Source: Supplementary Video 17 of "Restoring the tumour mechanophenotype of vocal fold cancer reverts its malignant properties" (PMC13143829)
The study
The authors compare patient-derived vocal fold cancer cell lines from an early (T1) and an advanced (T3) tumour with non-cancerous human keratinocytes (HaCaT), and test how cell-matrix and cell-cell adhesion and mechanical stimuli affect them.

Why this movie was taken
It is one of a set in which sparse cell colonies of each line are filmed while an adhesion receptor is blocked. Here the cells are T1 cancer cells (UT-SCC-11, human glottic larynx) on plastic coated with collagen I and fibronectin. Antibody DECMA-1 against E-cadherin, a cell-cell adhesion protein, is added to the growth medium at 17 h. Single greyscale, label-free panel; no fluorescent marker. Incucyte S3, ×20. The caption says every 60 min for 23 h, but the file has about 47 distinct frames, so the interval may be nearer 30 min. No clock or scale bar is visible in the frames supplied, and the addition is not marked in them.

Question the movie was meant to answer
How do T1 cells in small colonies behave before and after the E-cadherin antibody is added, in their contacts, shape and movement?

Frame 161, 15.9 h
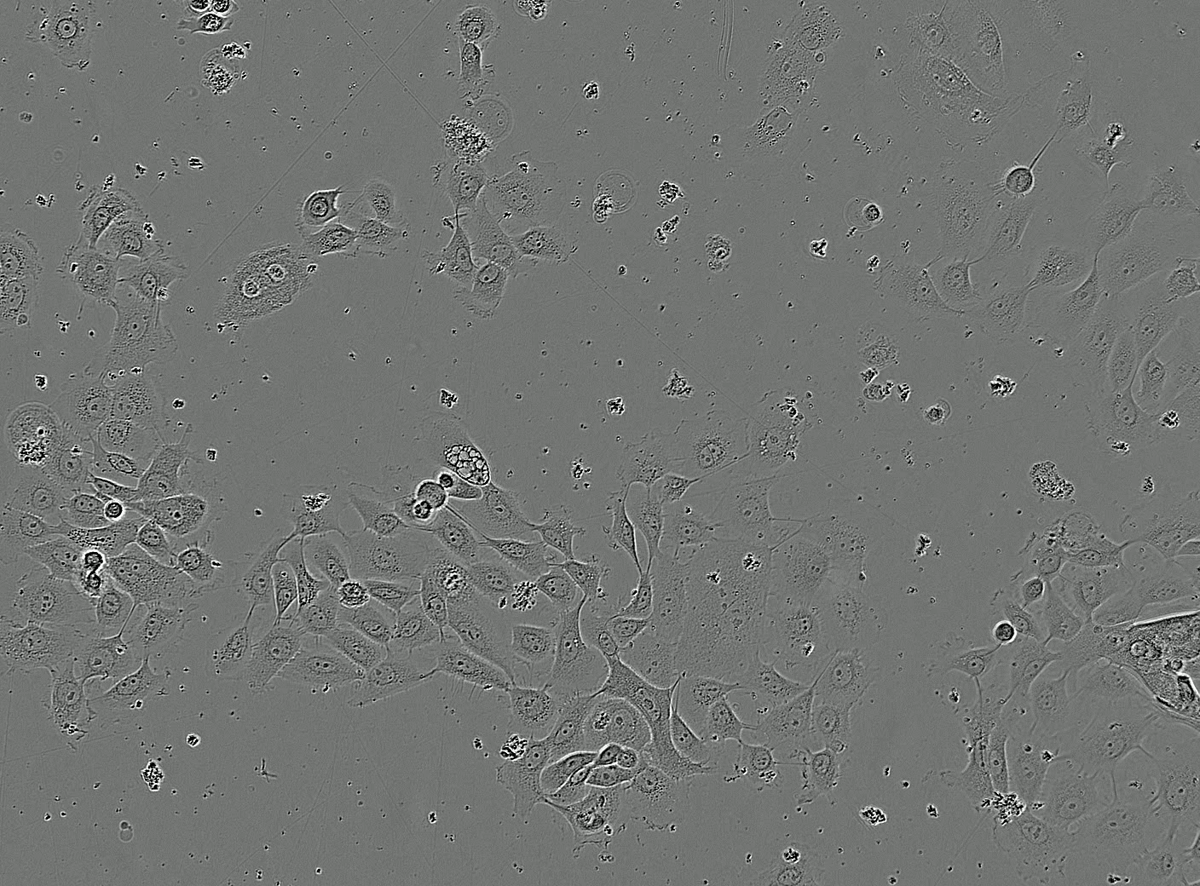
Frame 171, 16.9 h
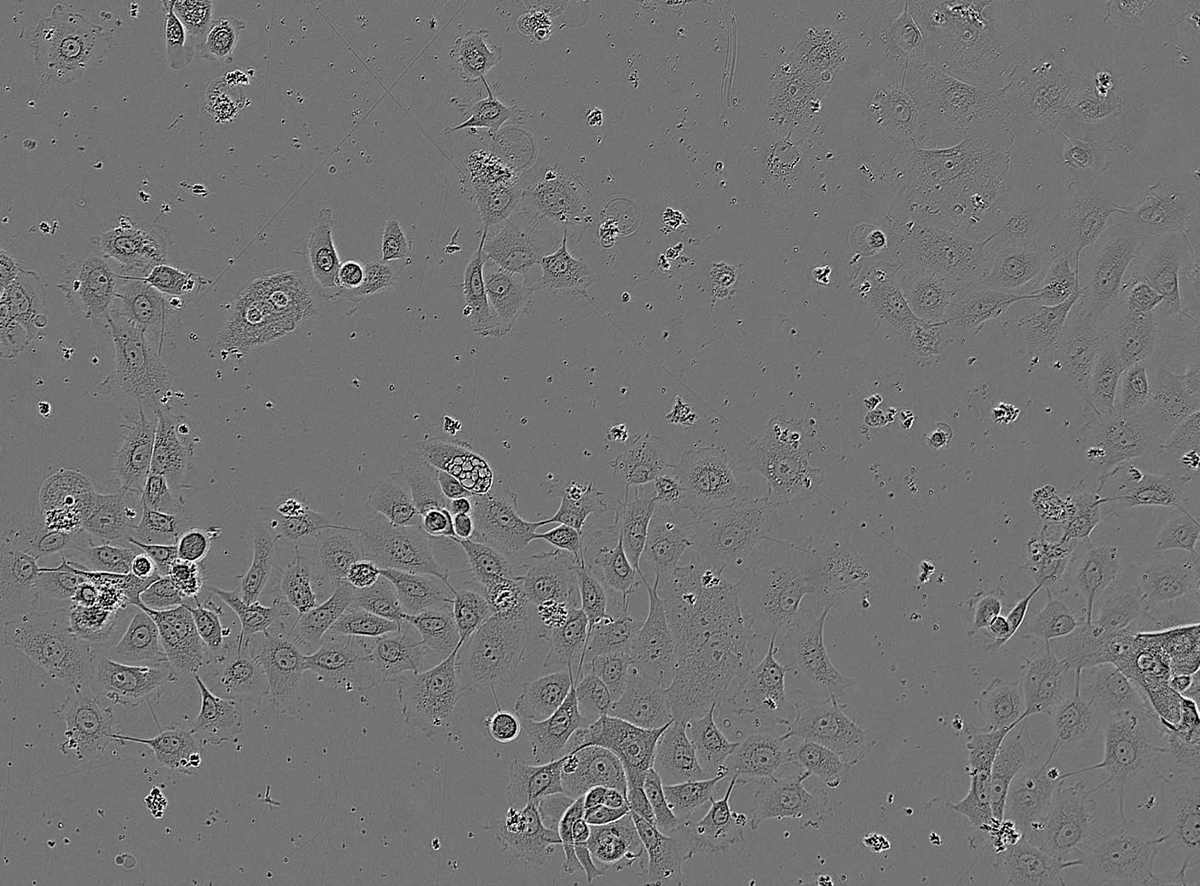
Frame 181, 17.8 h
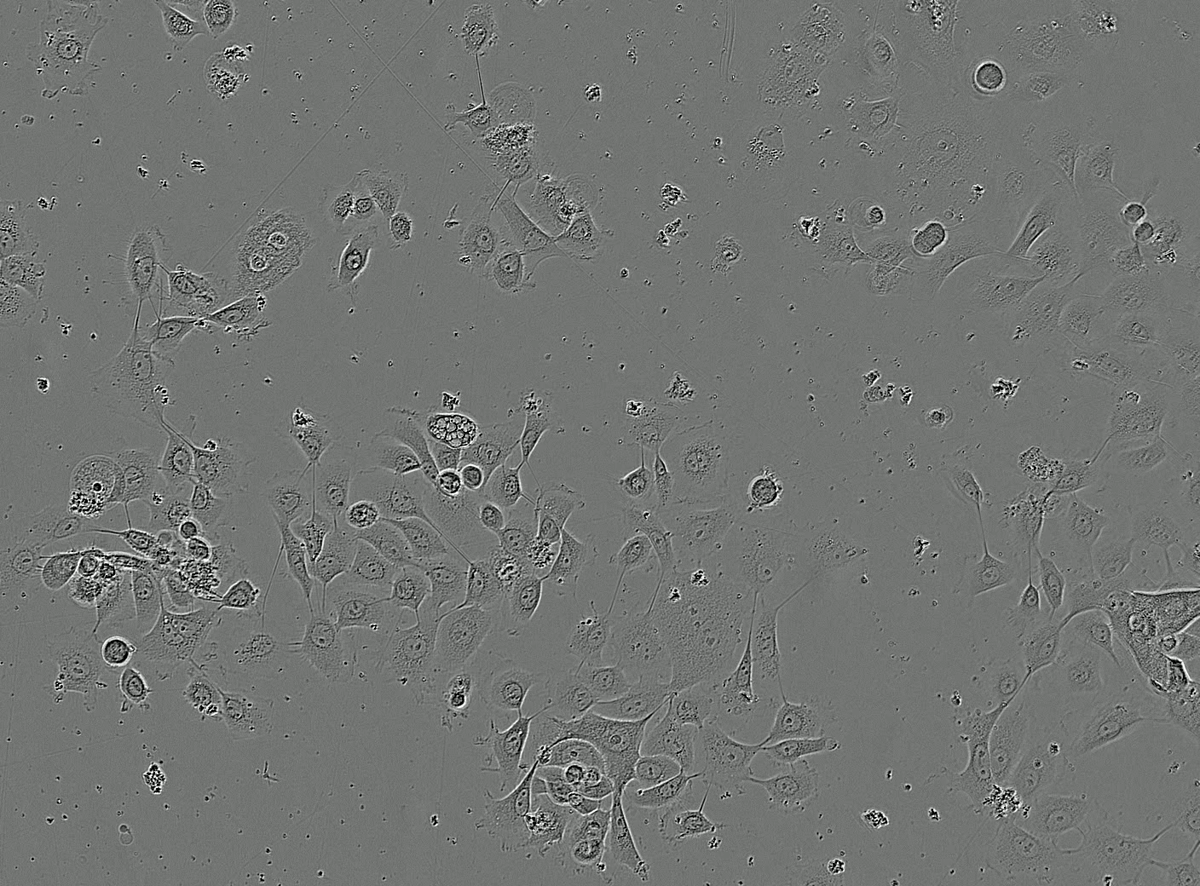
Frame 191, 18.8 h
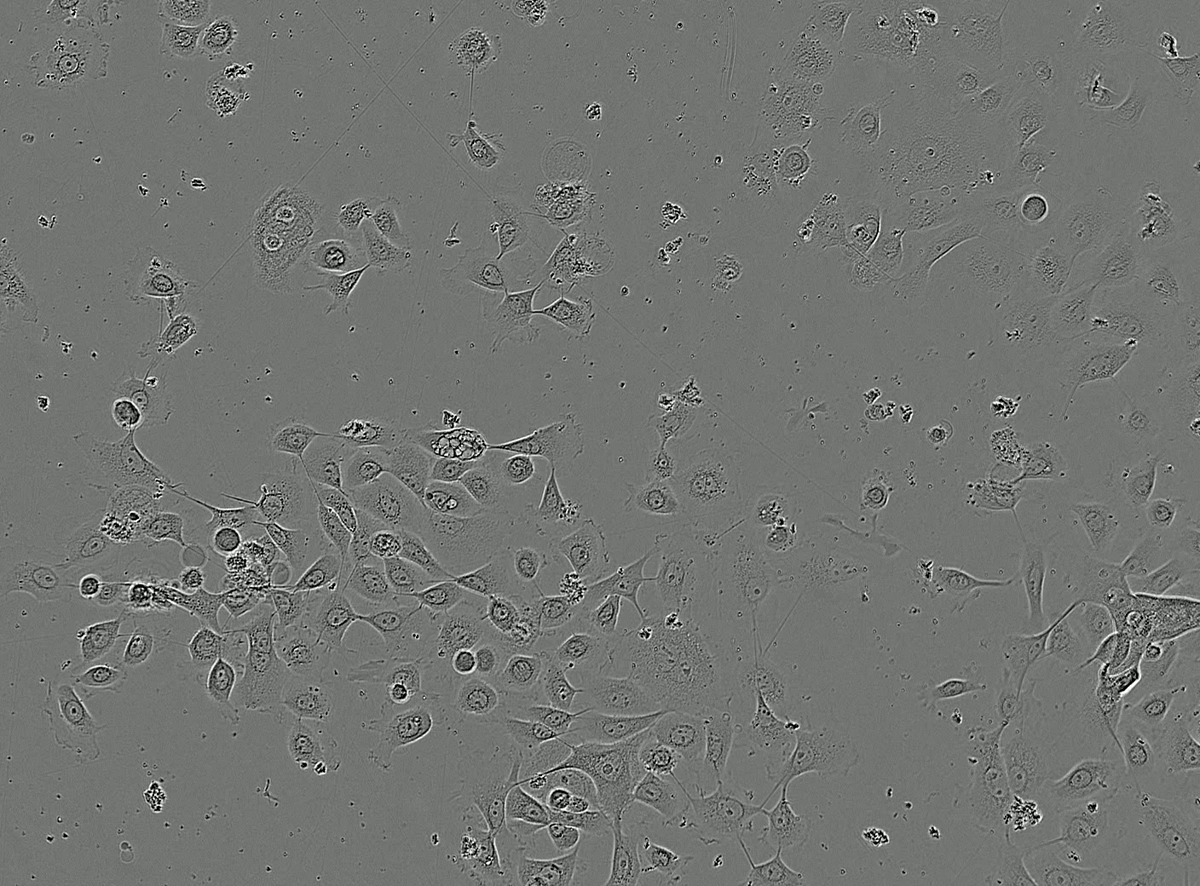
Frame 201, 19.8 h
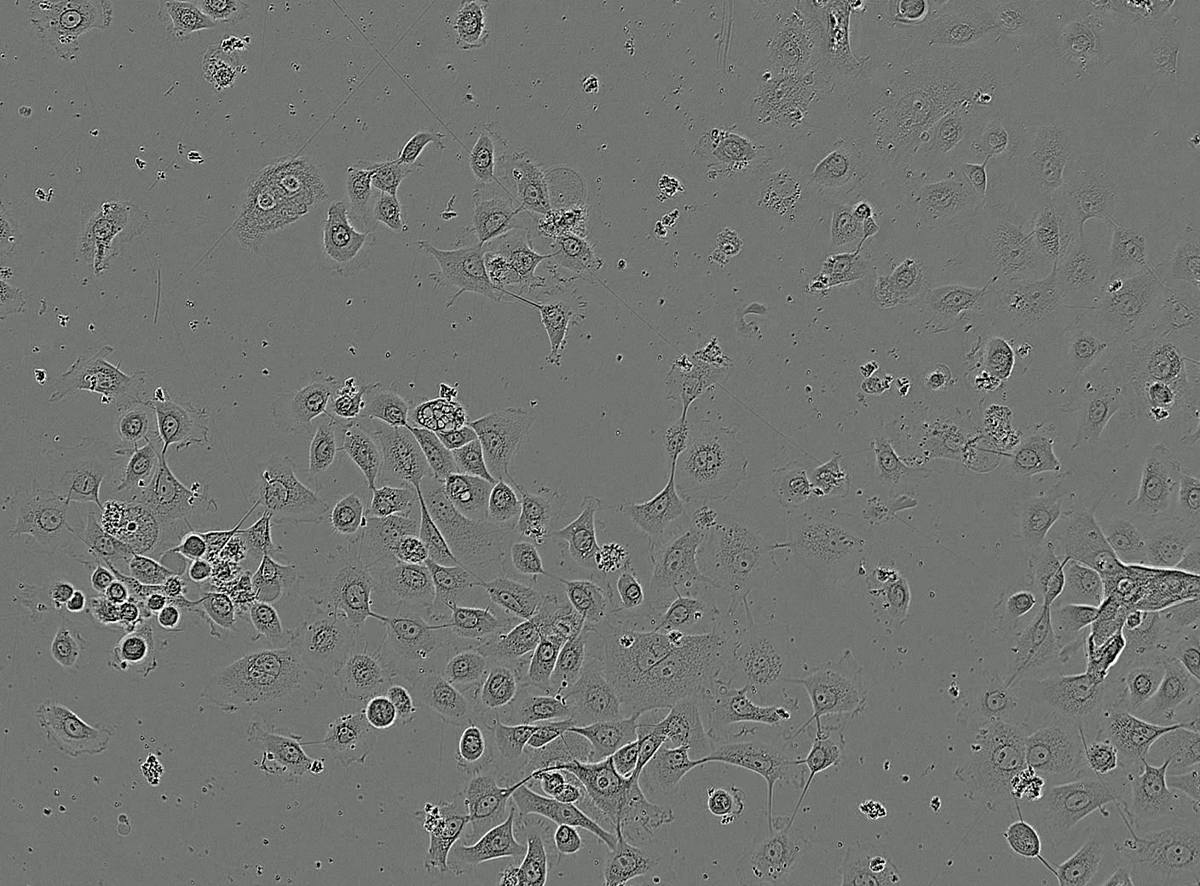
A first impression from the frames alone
Two-stage loss of cohesion: a stretched, tethered stage, then small, rounded-edged cells with little polarity. Seen: from 15.9 to about 18.8 h the opened islands are mostly angular or spindle-shaped cells joined by long processes. By 19.8-21.8 h many cells in the same area are compact ovals with short fringes all round and few connections, although some tethers remain. The notes record both shapes but not their order as a sequence. Inference: residual junctions may first carry tension that stretches the cells. Once these contacts fail, cells may relax and lose the axis that the contacts imposed. Slow E-cadherin internalisation, gradual antibody toxicity or loss of matrix spreading could give the same order.

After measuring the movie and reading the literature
Colony cells separate gradually; shape sequence is weak
In one hand-scored window, early vocal fold cancer cells with no visible neighbour contact rose from 1 of 33 to 18 of 40 over about six hours after the E-cadherin antibody, but cell-body measurements did not show a switch from stretched to rounded cells; whether single cells follow that order could not be tested.

The decisive test, following single cells through loss of their last tether, could not be run: images are hourly, displacements large and the plate shifts. There is also no sparse T1 + IgG control, and my contact scoring was unblinded. Within these limits I find loss of cohesion, but not the two shape stages.

The file holds 23 distinct hourly images, the last frozen from frame 221; the claim rests on seven. Before addition cells form flat, cohesive islands; from 161 the islands are open and the cells angular with thin processes.

In one T1 window, cells with no visible contact numbered 1/33, 3/36, 11/50, 12/50, 17/47 and 18/40 at frames 165, 175, 195, 205, 215 and 225. Cells joined only by thin processes went from 7/33 to 17/50 and then to 6/40. Contact loss by way of thin processes is therefore seen there, with a pause at 195-205. Automated counts and neighbour distances did not reproduce the trend, but they merged cells that are separate by eye.

The shape half fails. Median body aspect ratio was 1.61 early and 1.58 late (172 and 132 body measurements, p=0.85), with unchanged shares of long and near-round bodies. Leaning the other way, bodies became slightly smaller and smoother (area rho=-0.21, circularity rho=0.23, n=153), and the segmentation cuts off processes. Isolated cells were already 11/50 at 195, and long bodies were still 30% of 40 at 215 and 12% of 42 at 225.

The proposed mechanism predicts rounding on contact loss. Early isolated cells (n=12) were rounder than attached ones (n=64, p=0.001), which fits. Late isolated cells (n=33) were not (p=0.98), and one recognisable cell became longer instead. Tension is untested.

T3 cells with the same antibody show no shape trend; HaCaT stays cohesive by eye. A contrast jump and plate shift at 161 occur in 4 of 4 movies measured, and gaps also open in T3 with an integrin antibody. Handling may therefore shape the first image, and the cause of separation is not isolated by this movie.

The paper states that E-cadherin blockade causes scattering, elongation and movement; Fig. 3 and Extended Data Fig. 4 do not plot it. Antibody scattering to 91% isolated MCF-7/6 cells was reported in 1993. What remains new is an hourly count in one window. Ordinary asynchronous scattering is the best reading (about 75%).

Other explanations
1) Tether tension stretches cells, which relax when the last tether fails. The decisive test (single-cell tracks through tether loss, with a junction or force signal) could not be run. For: at 165-195 isolated cells are rounder (n=12, AR 1.31) than thin-process (n=26, 1.60) and broadly attached cells (n=38, 1.75), p=0.001. Against: at 205-225 isolated cells (n=33, 1.68) do not differ from thin-process (n=21, 1.77) or broad (n=23, 1.55), p=0.98; 1 recognisable cell shows the reverse order. About 10%.
2) Handling, focus or medium change. Image s.d. jumps at 161 in 4 of 4 movies measured: T1 DECMA-1 11.0 to 19.5, T1 anti-alpha3alpha6 12.3 to 20.1, T3 DECMA-1 16.4 to 21.3, HaCaT 10.8 to 14.0, with a shared sideways shift of about -18 to -23 px, and further sideways shifts at 211-221. Gaps also appear from 161 in T3 + anti-alpha3alpha6 by eye. Likely contributes to the look of the first image (about 60%); a role in the later separation cannot be excluded without IgG.
3) Slow toxicity or loss of spreading: debris, dead rounded cells, slight area fall for it; most cells stay attached and fringed against it. About 15% as part contributor.
4) Recently divided small oval cells: not measured.

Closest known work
PMC1968539 (opened) is the nearest: MCF-7/6 cells plated 24 h with anti-E-cadherin MB2, 91% isolated against about 5% in controls, the same isolated-cell measure. Differs: breast line, antibody present from seeding, endpoint only. PMC13143829 (source, opened in part): same movie, scattering and elongation stated. PMC1977417 (opened): HECD-1 blocks aggregation and gives non-coherent aggregates of colorectal cells in collagen gel. PMC5379206 (abstract only): HGF weakens cadherin adhesion and raises pulling forces between MDCK cells. PMC3538754 (abstract only): heregulin scattering of MCF7. What is left as new: only an hourly count of contact loss in one T1 window, a detail of a known effect.

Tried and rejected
Component-based counting of isolated cells gave 0-8% in the focus region where separate cells are plain by eye, so it was judged insensitive. It went against a steady rise: whole field at one setting 7, 11, 6, 12, 14, 17, 10%, falling in the last image. Line-filter tether map also lit up cell outlines: not used, so tethers have no automated count. First segmentation followed debris and scratches. Nearest-neighbour distance of bodies (41-47 px in focus region) showed no trend and so does not support contact loss either. AR outside the focus region swings between hours (1.43 at 205, 1.90 at 225), showing hour-to-hour noise as large as any claimed change. Two distinctive cells were followed; identity of the second across 175-185 is uncertain.

